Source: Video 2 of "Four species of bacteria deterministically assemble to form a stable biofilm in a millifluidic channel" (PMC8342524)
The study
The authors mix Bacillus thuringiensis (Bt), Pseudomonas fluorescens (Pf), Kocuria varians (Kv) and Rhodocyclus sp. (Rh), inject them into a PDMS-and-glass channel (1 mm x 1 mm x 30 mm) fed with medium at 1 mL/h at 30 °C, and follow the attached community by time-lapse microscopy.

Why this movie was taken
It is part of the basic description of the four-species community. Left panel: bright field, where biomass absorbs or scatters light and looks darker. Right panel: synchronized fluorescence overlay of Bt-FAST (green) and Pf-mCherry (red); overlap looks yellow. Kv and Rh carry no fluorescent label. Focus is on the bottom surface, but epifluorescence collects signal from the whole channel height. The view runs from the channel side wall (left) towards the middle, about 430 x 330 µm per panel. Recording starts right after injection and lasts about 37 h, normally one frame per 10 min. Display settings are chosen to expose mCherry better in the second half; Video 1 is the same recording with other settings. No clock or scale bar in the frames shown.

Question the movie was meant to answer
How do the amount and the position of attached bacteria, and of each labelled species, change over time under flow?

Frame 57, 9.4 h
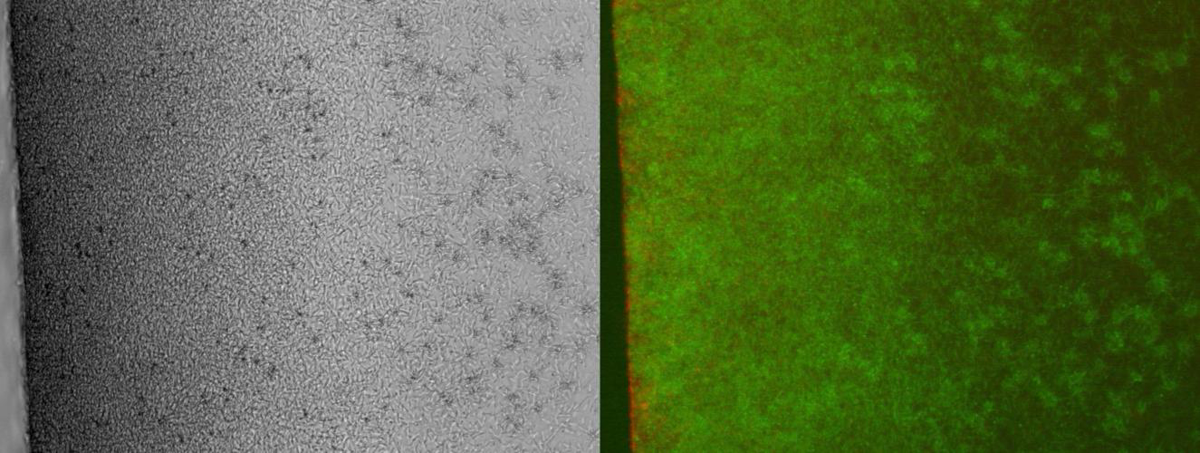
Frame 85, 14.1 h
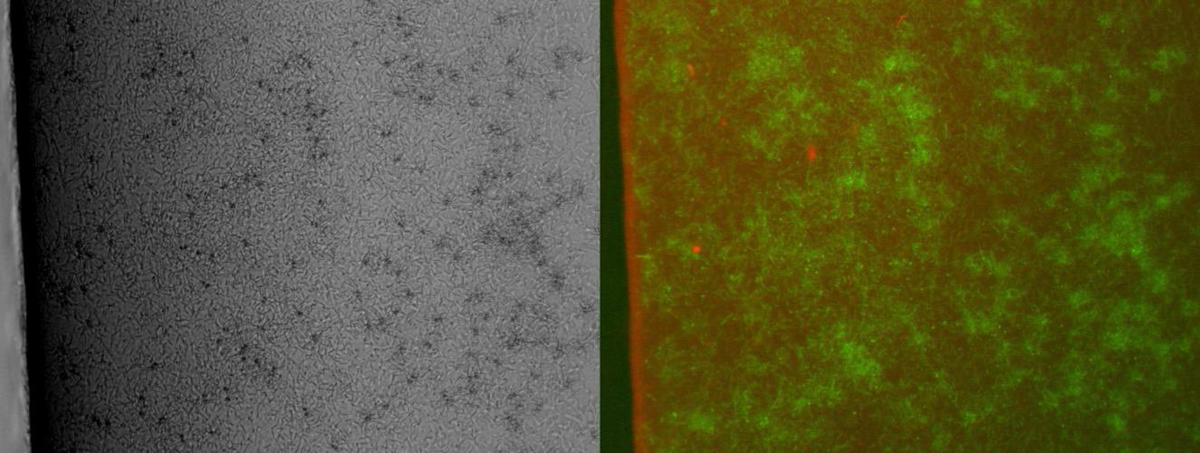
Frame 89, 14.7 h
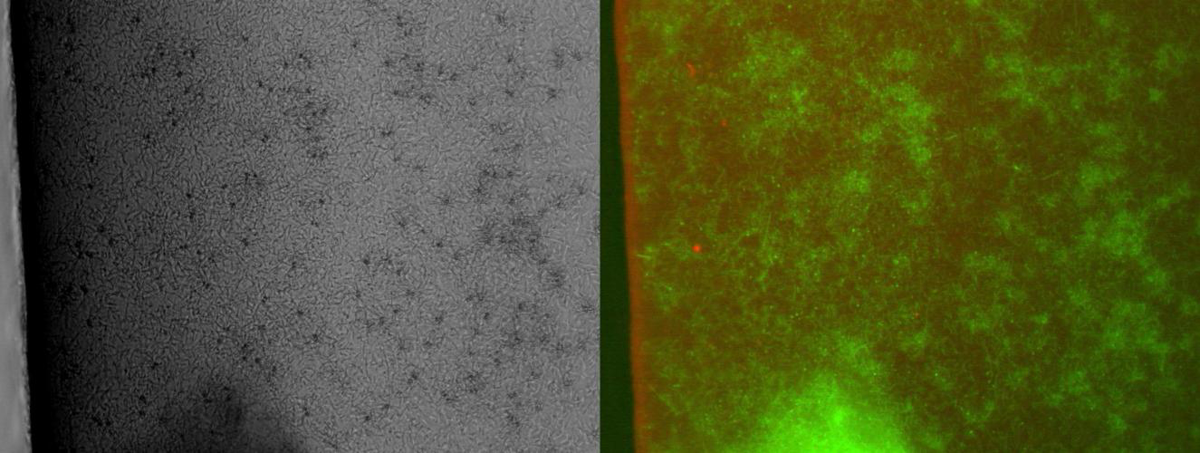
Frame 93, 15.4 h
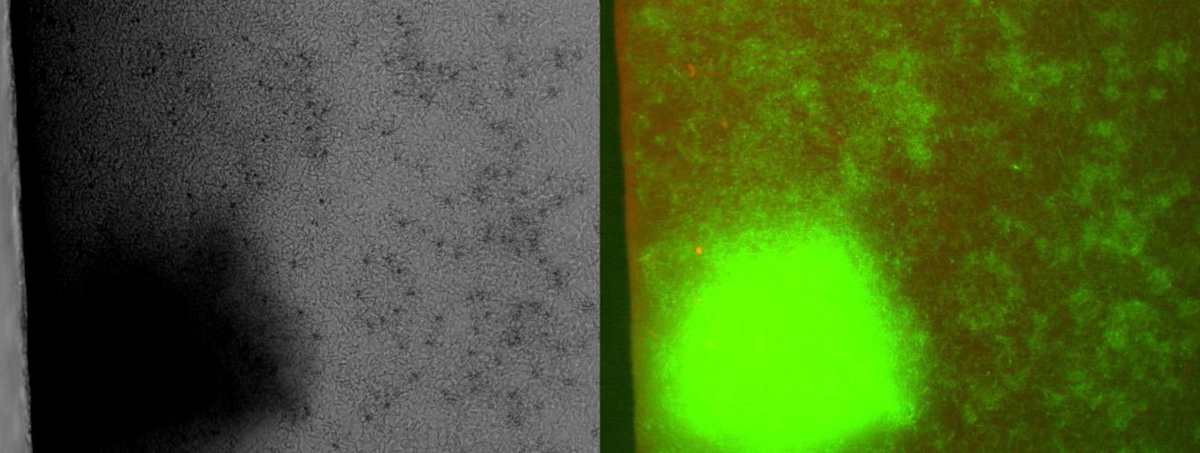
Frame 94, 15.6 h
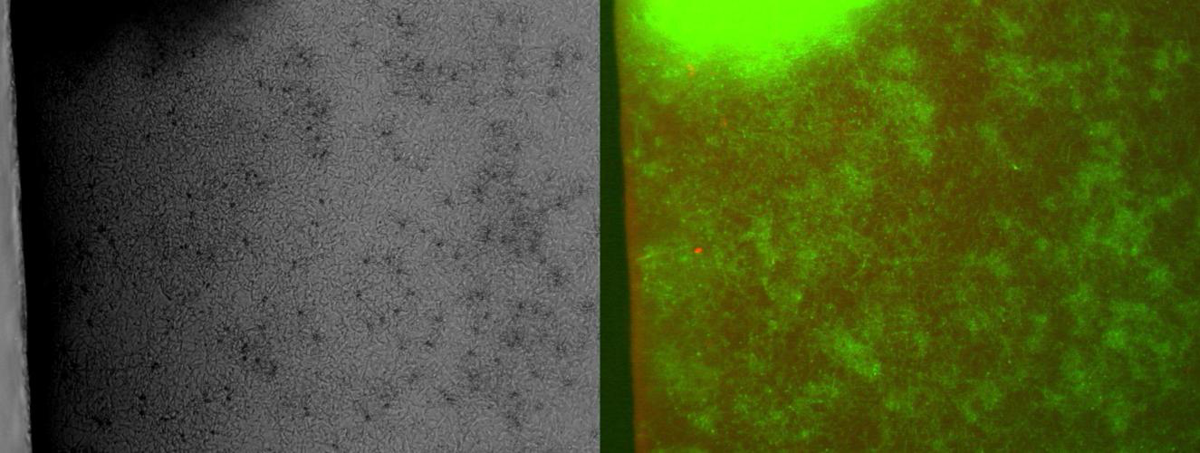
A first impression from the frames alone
Bt-FAST fades as Pf rises, then recovers. Seen: from 9.4 h to about 13 h Bt-FAST drops by a quarter to a third near the wall while rods still cover the bottom, and Pf-mCherry rises then plateaus. The strip outside the channel wall stays equally dark, which argues against a display change. From about 17.9 h Bt patches brighten strongly. The notes report no such fade in the Bt-only channel of Video 5. Inference: a community-level crisis such as oxygen depletion or Pf competition, followed by adaptation or regrowth of survivors. Fluorogen depletion or less FAST per cell are open alternatives.

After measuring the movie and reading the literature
Bacillus signal dips, then recovers, as published
The labelled Bacillus in this four-species biofilm really does lose signal from about 9 to 13 hours and then recovers, but the source paper already plots this dip in replicates and links it to oxygen use, mainly by Pseudomonas; the one small extra, in this single recording, is that Bacillus beside Kocuria clusters keeps more of its signal.

Bt builds an early carpet, thickest towards the side wall, and its FAST signal then falls. Over the inner field it peaks at 8.5 h and reaches a minimum at 12.5 h, a net loss of 29%. All 30 of 30 tiles fall, from about 56% at the wall to 11% furthest in, after background subtraction. The earlier level is passed again at 16-19 h. The strip outside the wall is steady, the far field nearly so, and frames run smoothly. The first reader's observation is confirmed.

The fall repeats in the one other four-species movie opened, Video 4, in 49 of 49 tiles, though about 3 h earlier and without time to see recovery. Bt alone, Video 5, has no early dip. Video 1 is the same recording.

The paper already has this. Fig 3a plots hump, decline and recovery in three replicates; Table 1 puts the turn at 12.58 h. The text says the oscillation is absent in Bt alone, and Fig 8a shows it in Bt-Pf-Kv but not Bt-Kv. The authors attribute it to oxygen depletion, mostly by Pf, from the GFP/FAST comparison. The oxygen idea is thus theirs, and indirect: oxygen was not measured in these channels.

One part of the first reading misleads. Bottom Pf peaks near 6.5 h and falls alongside Bt; the later red peak matches Pf on the roof. Epifluorescence adds both layers, and total red also dips, to 16 h.

Some measurements sit badly with a simple loss of oxygen and cells. Optical density rises throughout, rods still cover most of the bottom, and the loss is greatest at the wall, where oxygen enters. Whether Bt left or carried less FAST is untested. Fluorogen shortage is unlikely but also untested.

A small extra remains. At Kv sites chosen before the dip, Bt signal was kept better than in carpet matched for brightness and distance from the wall, in 78 of 90 matched sites across the three fading strips. There was no benefit in the far field (25 of 41), and Video 4 does not support it, because bright and dim areas there lose the same absolute signal. So this is one recording, compatible with Kv holding Bt in place, a modest extension of the paper's own Kv grip effect. Retention of living cells and regrowth from them were not seen. Overall: a real, already published feature of low interest.

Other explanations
1. Less FAST per cell in Bt still in place (about 22%, may contribute). For: rods still cover the bottom, optical density rises. Against: constitutive promoter, better retention beside Kv. Not excluded.
2. Direct Pf antagonism not through oxygen (about 7%). For: the dip needs Pf. Against: no specific evidence; Bt-Pf shows a slow phase rather than a dip.
3. Fluorogen shortage (about 5%). Against: the signal later climbs far above the first peak with more Bt and Pf present, and Bt alone becomes very bright. Dose not tested.
4. Display, lamp, focus or bleaching artefact (about 1%). Against: level outside strip, nearly level far field, smooth frames, and the same dip in the paper's replicates.

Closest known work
Nearest: PMC8342524 (opened; the source) - same dip, timing, recovery, Bt-alone control and oxygen interpretation. Left as new: only the better retention of Bt signal beside Kv clusters during the dip, in one recording.
PMC6037777 (opened, selected passages): E. coli in flow; GFP and mCherry plateau or decay when oxygen falls while FAST tracks growth. Same reporter logic; one species, and no such FAST dip in the passages read.
PMC8650569 (opened, selected passages): related four-species set with B. cereus, plate counts at 24 h intervals, too coarse for a 4 h dip.

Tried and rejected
Display change, splice, repeated frames: rejected. Rod area as a test of cell loss: saturates and mixes species. Per-rod brightness in Videos 4 and 5: noise peaks and crowding, not used. First Kv comparison used sites picked during the dip; redone with earlier sites, then matched for brightness and position with a shift null. Video 4 as support for Kv retention: withdrawn, since its absolute loss is uniform. Video 1 as replication: same recording.

